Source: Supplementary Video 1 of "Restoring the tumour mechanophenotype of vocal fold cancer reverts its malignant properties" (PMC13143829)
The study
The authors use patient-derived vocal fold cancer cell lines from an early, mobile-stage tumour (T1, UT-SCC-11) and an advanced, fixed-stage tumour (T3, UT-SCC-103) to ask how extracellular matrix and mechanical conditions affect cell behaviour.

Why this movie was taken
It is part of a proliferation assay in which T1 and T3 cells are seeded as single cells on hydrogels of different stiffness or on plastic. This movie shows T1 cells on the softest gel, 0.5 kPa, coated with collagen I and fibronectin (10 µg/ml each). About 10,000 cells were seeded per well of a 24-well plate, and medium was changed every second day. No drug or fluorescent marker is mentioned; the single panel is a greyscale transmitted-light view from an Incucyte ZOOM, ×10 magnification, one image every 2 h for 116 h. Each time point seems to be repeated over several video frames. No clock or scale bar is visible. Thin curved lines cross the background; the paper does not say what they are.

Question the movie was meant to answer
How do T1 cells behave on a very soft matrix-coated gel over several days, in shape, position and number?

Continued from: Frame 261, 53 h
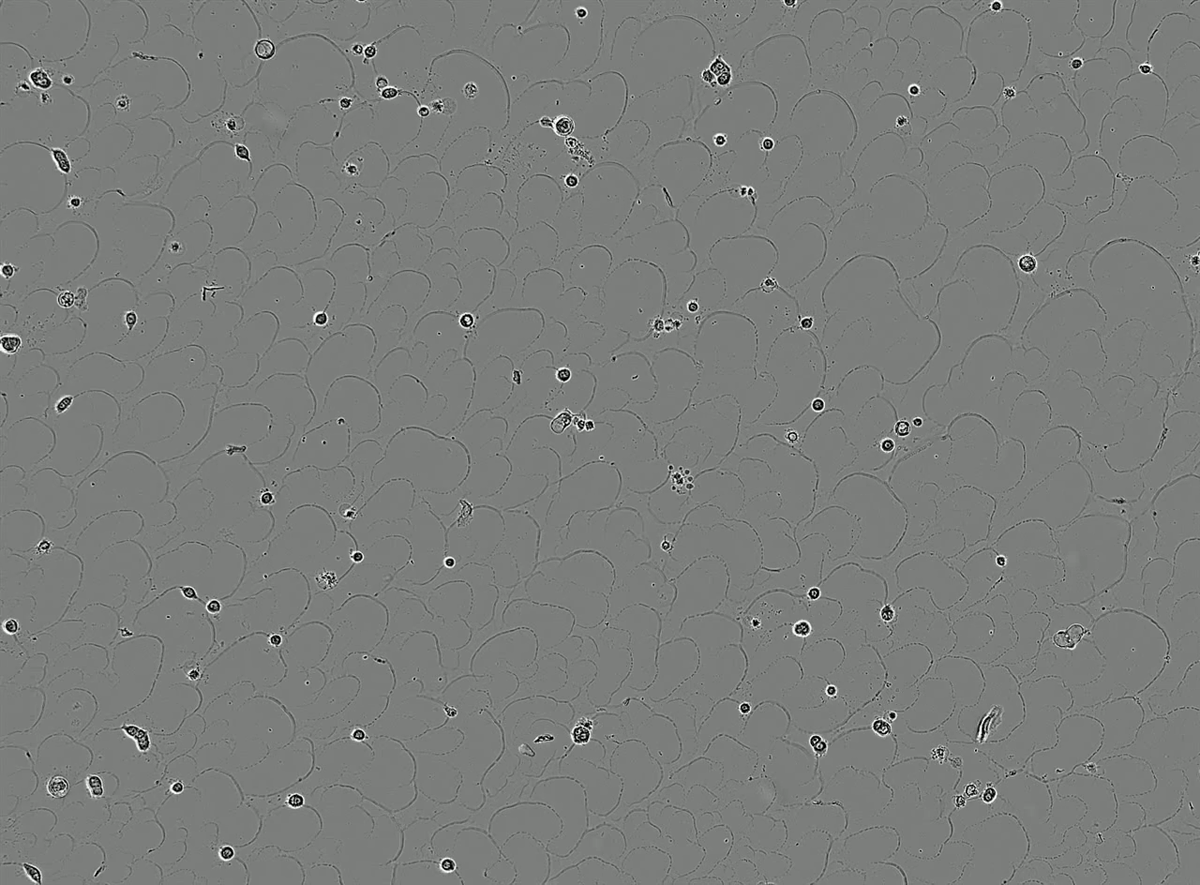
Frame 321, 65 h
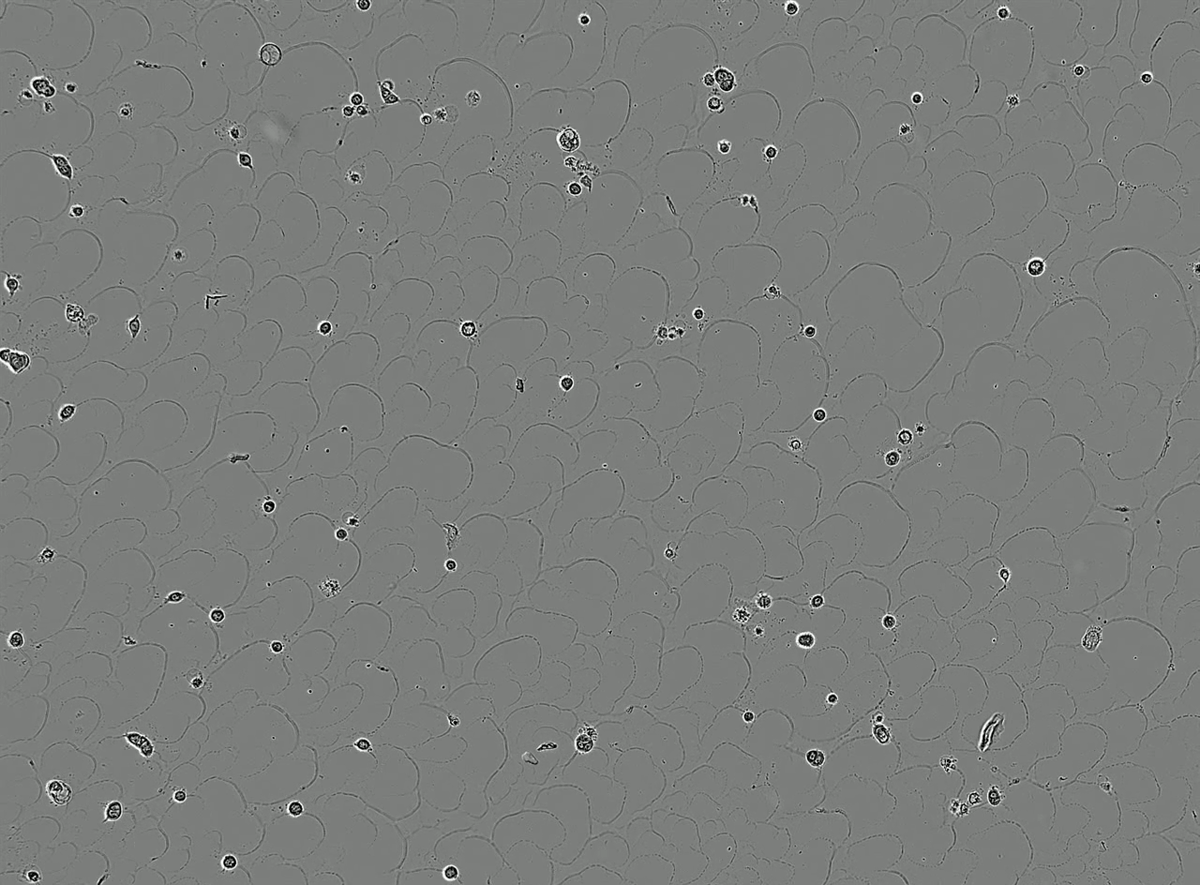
The survivors keep gathering while dying cells lose their hold on the gel, so the number still shows no clear rise. The ring of apoptotic bodies below the centre loosens by 55 h and is gone by 57 h, when granular clusters briefly appear farther to the lower right. The vesicular pair leaves its place between 59 and 61 h, as a similar pair settles in the lower right-centre and stays. Probably these are the same remains drifting and re-sticking, so they add neither new cells nor new deaths.

Living cells still find one another. The two cells that met in the lower right-centre are drawn into one tightening outline but still show two lobes at 65 h, which fits compaction and not division. An upper-left pair moves several diameters to a neighbour by 59 h and the group holds together, probably through cadherin adhesion. A round cell to the right becomes teardrop-shaped, so weak grip persists.

The right-hand cell wrapped by vesicular remains is smooth and bright-rimmed from 55 h and about a third wider than before they arrived, so it has survived. Uptake is plausible, since many non-professional cells, cancer cells included, can engulf others (PMC6695441), but remains packed against it would look similar. The large upper-centre cell rounds up brightly around 59 to 61 h, then turns lumpy as its small partner disappears against it by 65 h, so merger, uptake or blebbing is likelier than mitosis.

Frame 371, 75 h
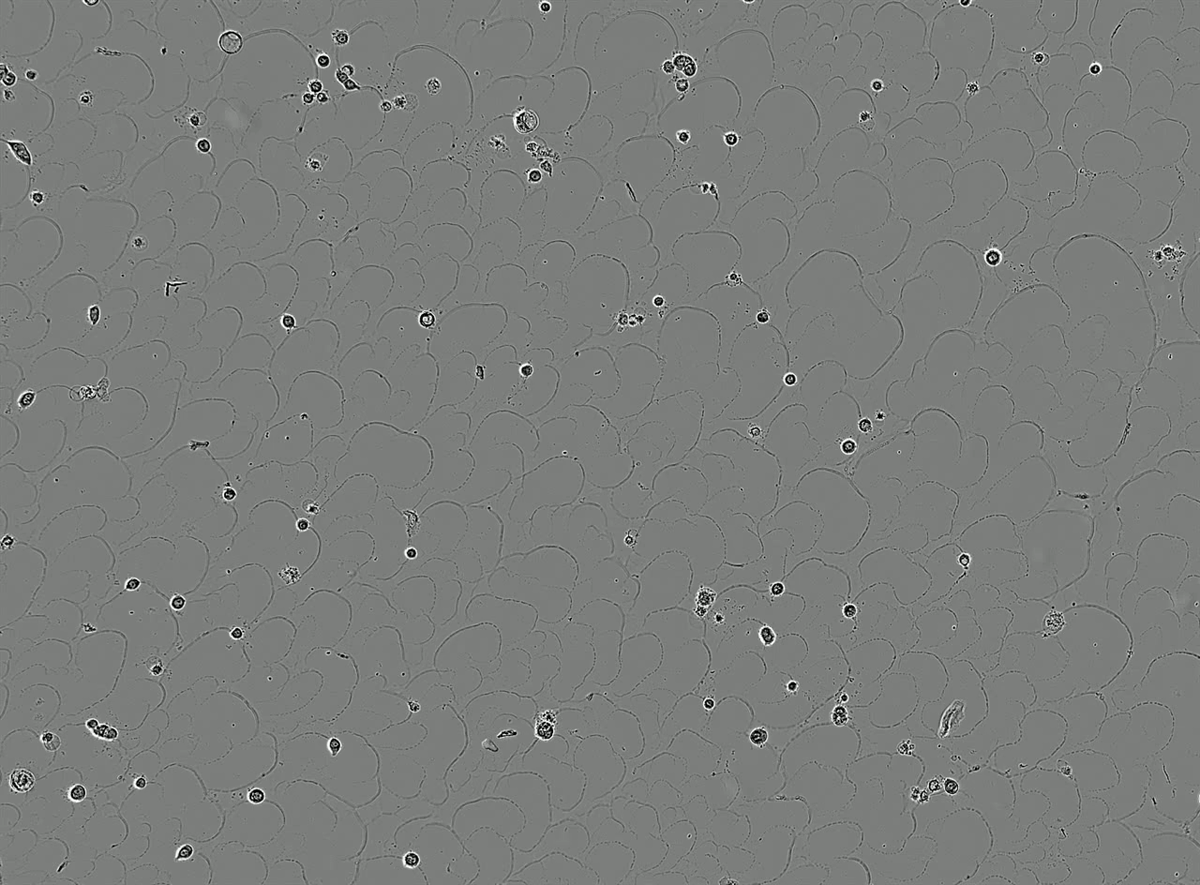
The living cells keep weak, reversible grip and contact, while dying material still moves passively. A lower-left cell migrates to its neighbour, touches it around 69 to 70 h and is back near its starting place by 72 h, so meeting does not always produce stable cadherin adhesion. Nearby, the elongated group that separate cells formed during the first day, and that had drawn into one smooth outline, opens into a chain of three bodies by 73 to 75 h. Its members therefore kept their identity, which favours reversible compaction over fusion. The former angular pair below it behaves differently and stays one round body. Another cell creeps along a crease, and a spindle cell at left rounds by 69 h and elongates again by 74 h, so traction is not lost.

The vesicular cluster beside that spindle cell stays put until 74 h, then lies several diameters away at 75 h, too abruptly for crawling. The pale body at lower right turns granular, probably dying. A right-centre cell lengthens late, but completes no visible division. Number still does not clearly rise.

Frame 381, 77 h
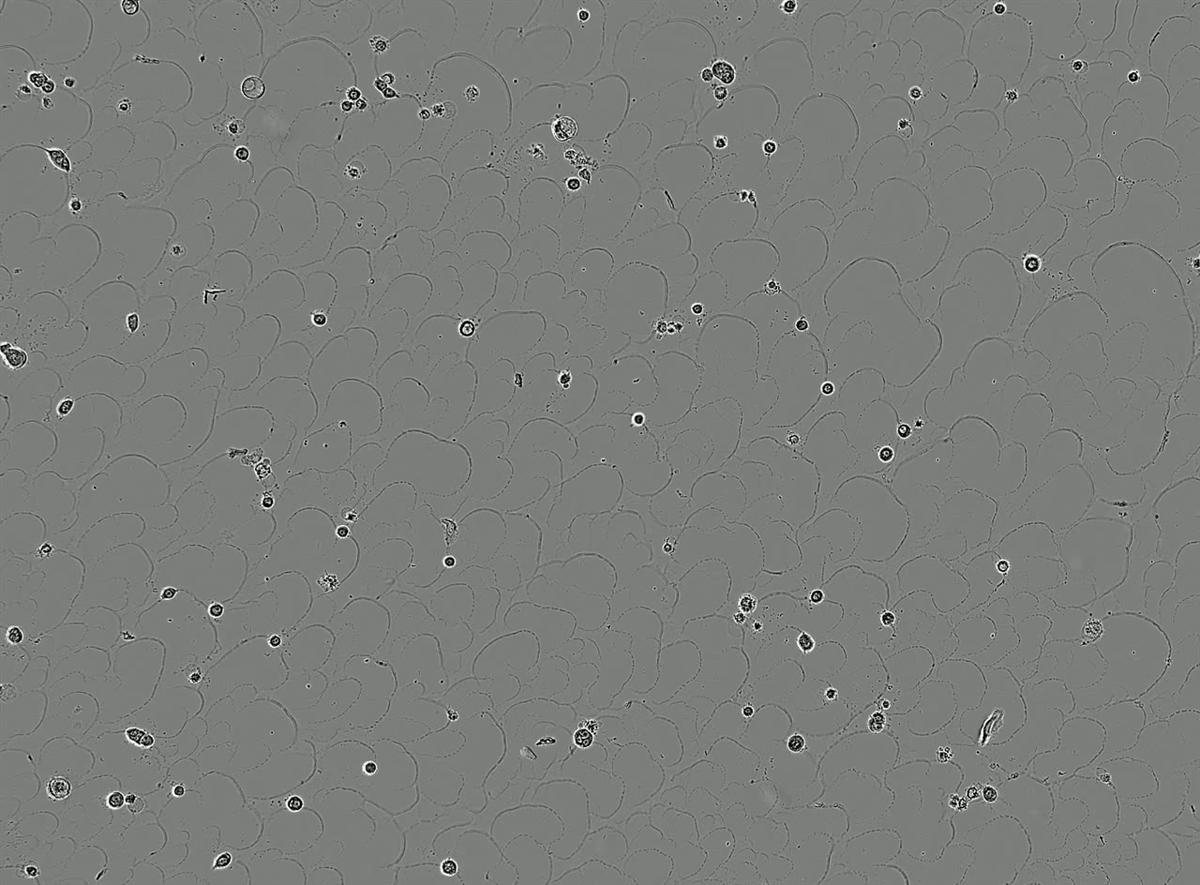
Weakly held cells and remains keep being rearranged by contact and drift, with no clear rise in number. The lower-left chain draws back into a larger body with a smaller one beside it, supporting reversible compaction, probably by contractility and cadherin adhesion, over full fusion. The compacted upper-centre cluster also becomes rounder. In the upper left, a round cell lying free beside a three-cell group at 75 h is gone by 77 h, and the group still has three members. The cell therefore probably drifted off and did not join them.

Dying material moves farther. A pale, ballooned body in the upper left, which had swollen in place to nearly twice its early area, lets go of its crease junction by 77 h. The vesicular cluster that jumped at 75 h leaves again and a similar one lies beside debris several diameters away. At lower left, a granular body vanishes and one now touches a nearby round cell, as if drifting remains had stuck to it. A round cell also appears on bare gel near the centre with no visible parent, so resettling is likelier than division. Left of it, the smooth round cell that had briefly looked double at 31 h becomes ragged with a small bleb, possibly early apoptosis.

The field shift brings in the left-edge cells.

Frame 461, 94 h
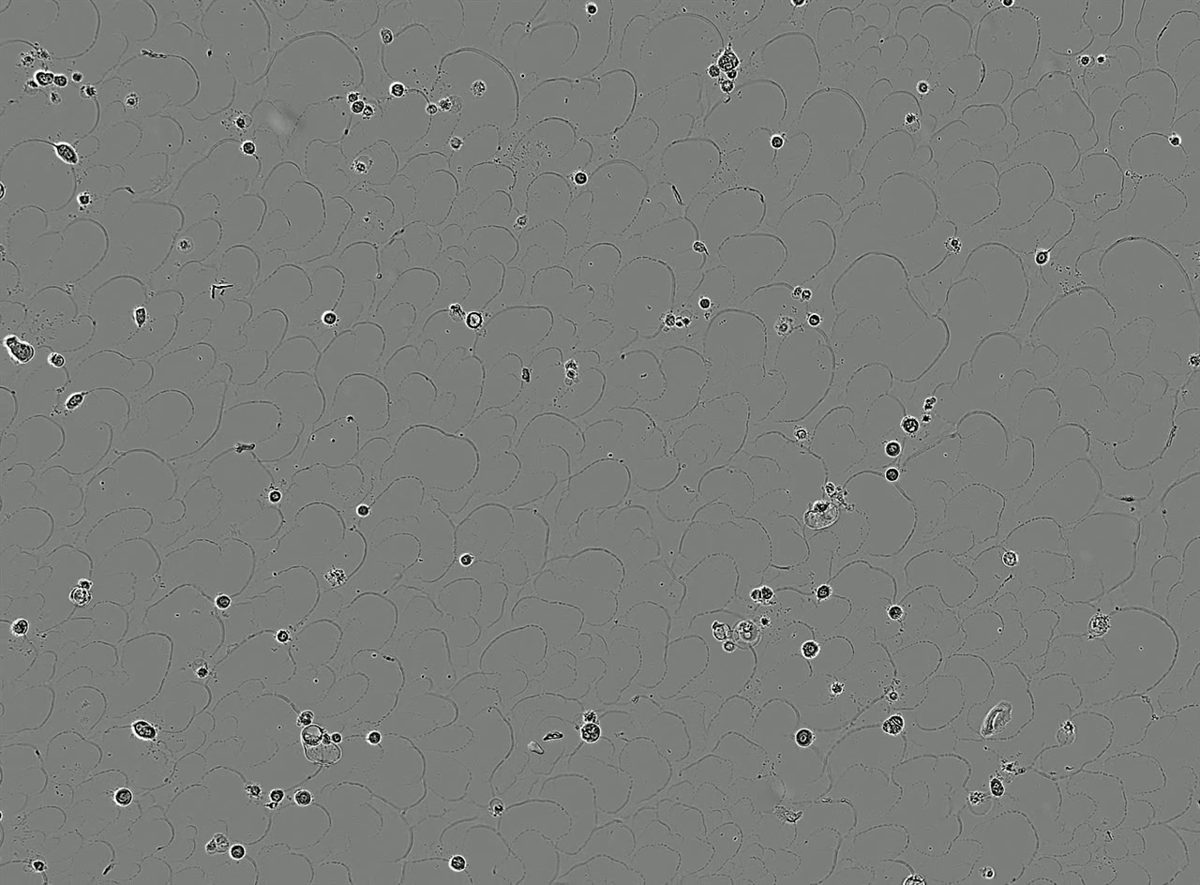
Weak anchorage now sorts the population: living cells mostly hold their places, while dying material is swept around. The ballooned body that let go in the upper left appears step by step down across the field, reaching bare gel left of the lower right-centre group by 88 h. Such a path fits passive drift of barely attached remains.

Slow death also runs in place. The large upper-centre cell swells into a wide, pale envelope, and a swollen vesicular body at lower left shrinks and turns ragged. Then, between 92 and 94 h, about 20 of some 80 bodies change place, against about four in a usual interval. Both dying bodies vanish, with nearby debris and the left granular cluster, while large blistered clusters appear elsewhere. Fluid movement, perhaps from a medium change, is likelier than simultaneous deaths. Many round cells on creases stay, so their weak grip survives it.

At right, the cell that had taken on remains becomes two-lobed at 79 h; one lobe turns granular, slips off and is gone by 94 h, leaving a smooth round cell. That is shedding of remains, not division. The separate multicellular upper-centre cluster becomes ragged, probably as it loosens or gathers debris. The lower-left chain compacts into an oval again, and a nearby spindle cell rounds. Number still does not clearly rise.

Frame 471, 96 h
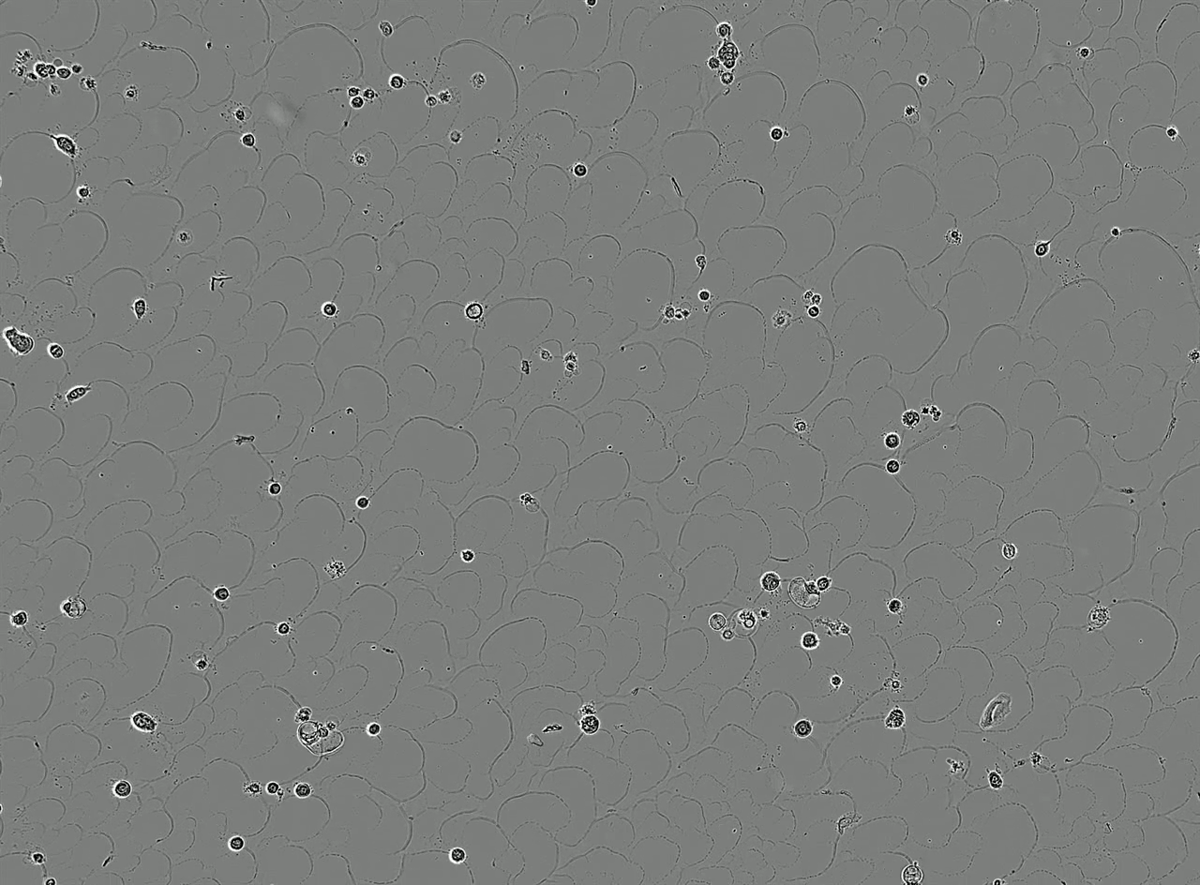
Dying material keeps moving while most round cells hold their places, so the disturbance at 94 h was not a single flush. In the lower right-centre, the large blistered body leaves its neighbouring debris and travels several diameters, coming to rest against a round cell; a strip of debris also appears nearby. Ballooned remains probably have little adhesion left, so they drift until they stick to a firmly held neighbour. Other granular bodies vanish or turn up on bare gel, including one below the centre, so these are poor counts of new deaths.

Beside the blistered body's new resting place, a touching doublet becomes one larger, smooth round body. Compaction by contractility and cadherin adhesion fits, as does failed separation of daughters; either way it adds no cell.

Grip still persists locally: the oval cell at left, below the large lobed body, draws out pointed ends again. A small round cell appears on a right-hand crease without a visible parent, probably resettled. Number does not clearly rise.

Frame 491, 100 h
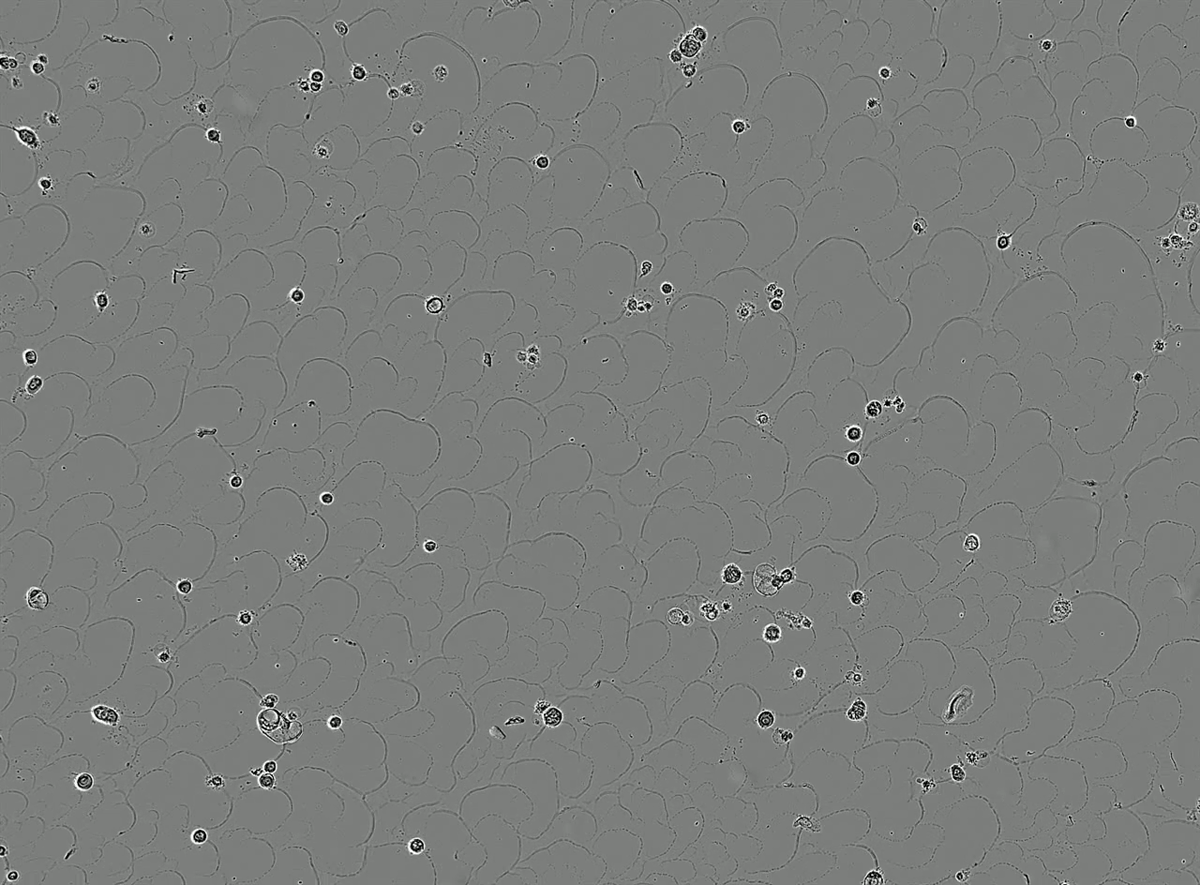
The cells keep contacting one another over these four hours, while loose remains drift. In the lower-left row of three, the middle round cell reaches its right-hand neighbour by 98 h and sits above it by 100 h. This short, stepwise approach fits weak traction followed by cadherin adhesion. However, the cell first appeared here at the 94 h disturbance and carries a scrap of debris, so passive drift onto a firmly held neighbour is as likely. At the left, the pointed cell rounds into an oval as a round cell moves closer by 98 h, another brief bout of spreading.

In the lower right-centre, one dying cell keeps a granular core inside a wide, pale envelope. The envelope becomes hard to see by 100 h, but low contrast could hide it, so rupture is not shown; such ballooning fits late membrane failure (secondary necrosis). A granular cluster left of that group leaves its place, and similar material appears on bare gel at 98 h, then is gone. The small cell newly seen on a right-hand crease at 96 h also disappears, and a similar one lies several diameters away, supporting loose resettling over division.

The field shift removes the large left-edge body; number still does not clearly rise.

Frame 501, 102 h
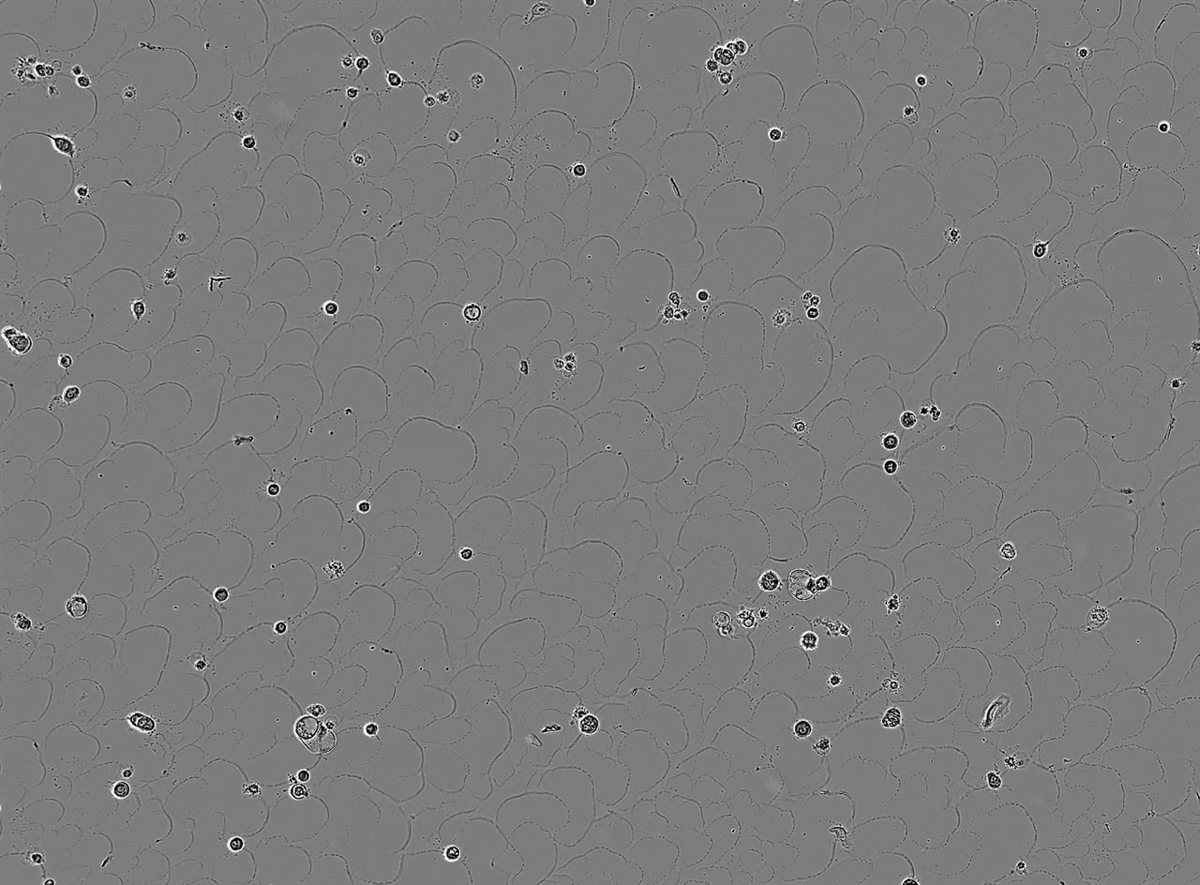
Contacts keep rearranging while surviving cells start to die. On a crease right of the lower right-centre group, a compact round cell becomes ragged and granular by 102 h. This fits apoptotic blebbing, and because the cell stays on its crease and its neighbours are unchanged, it is a more convincing new death than clusters that merely appear elsewhere. In the new lower-left pair, the original, lower cell gains a wide, pale rim while its partner stays compact, probably as its membrane begins to balloon.

In the upper left, a touching pair separates by about two diameters. Above centre, a small body closes on the adjoining granular cluster, by drift or weak traction. The large body in the upper-centre group again shows several members. That is expected of a compacted aggregate, since its cells could still be told apart on the second day. The pointed cell at upper left still tapers into a process, so some grip persists.

Small granular bodies leave the upper left and lower right, while one appears on bare gel at left, probably resettled. The field shift brings the large left-edge body back; number does not clearly rise.

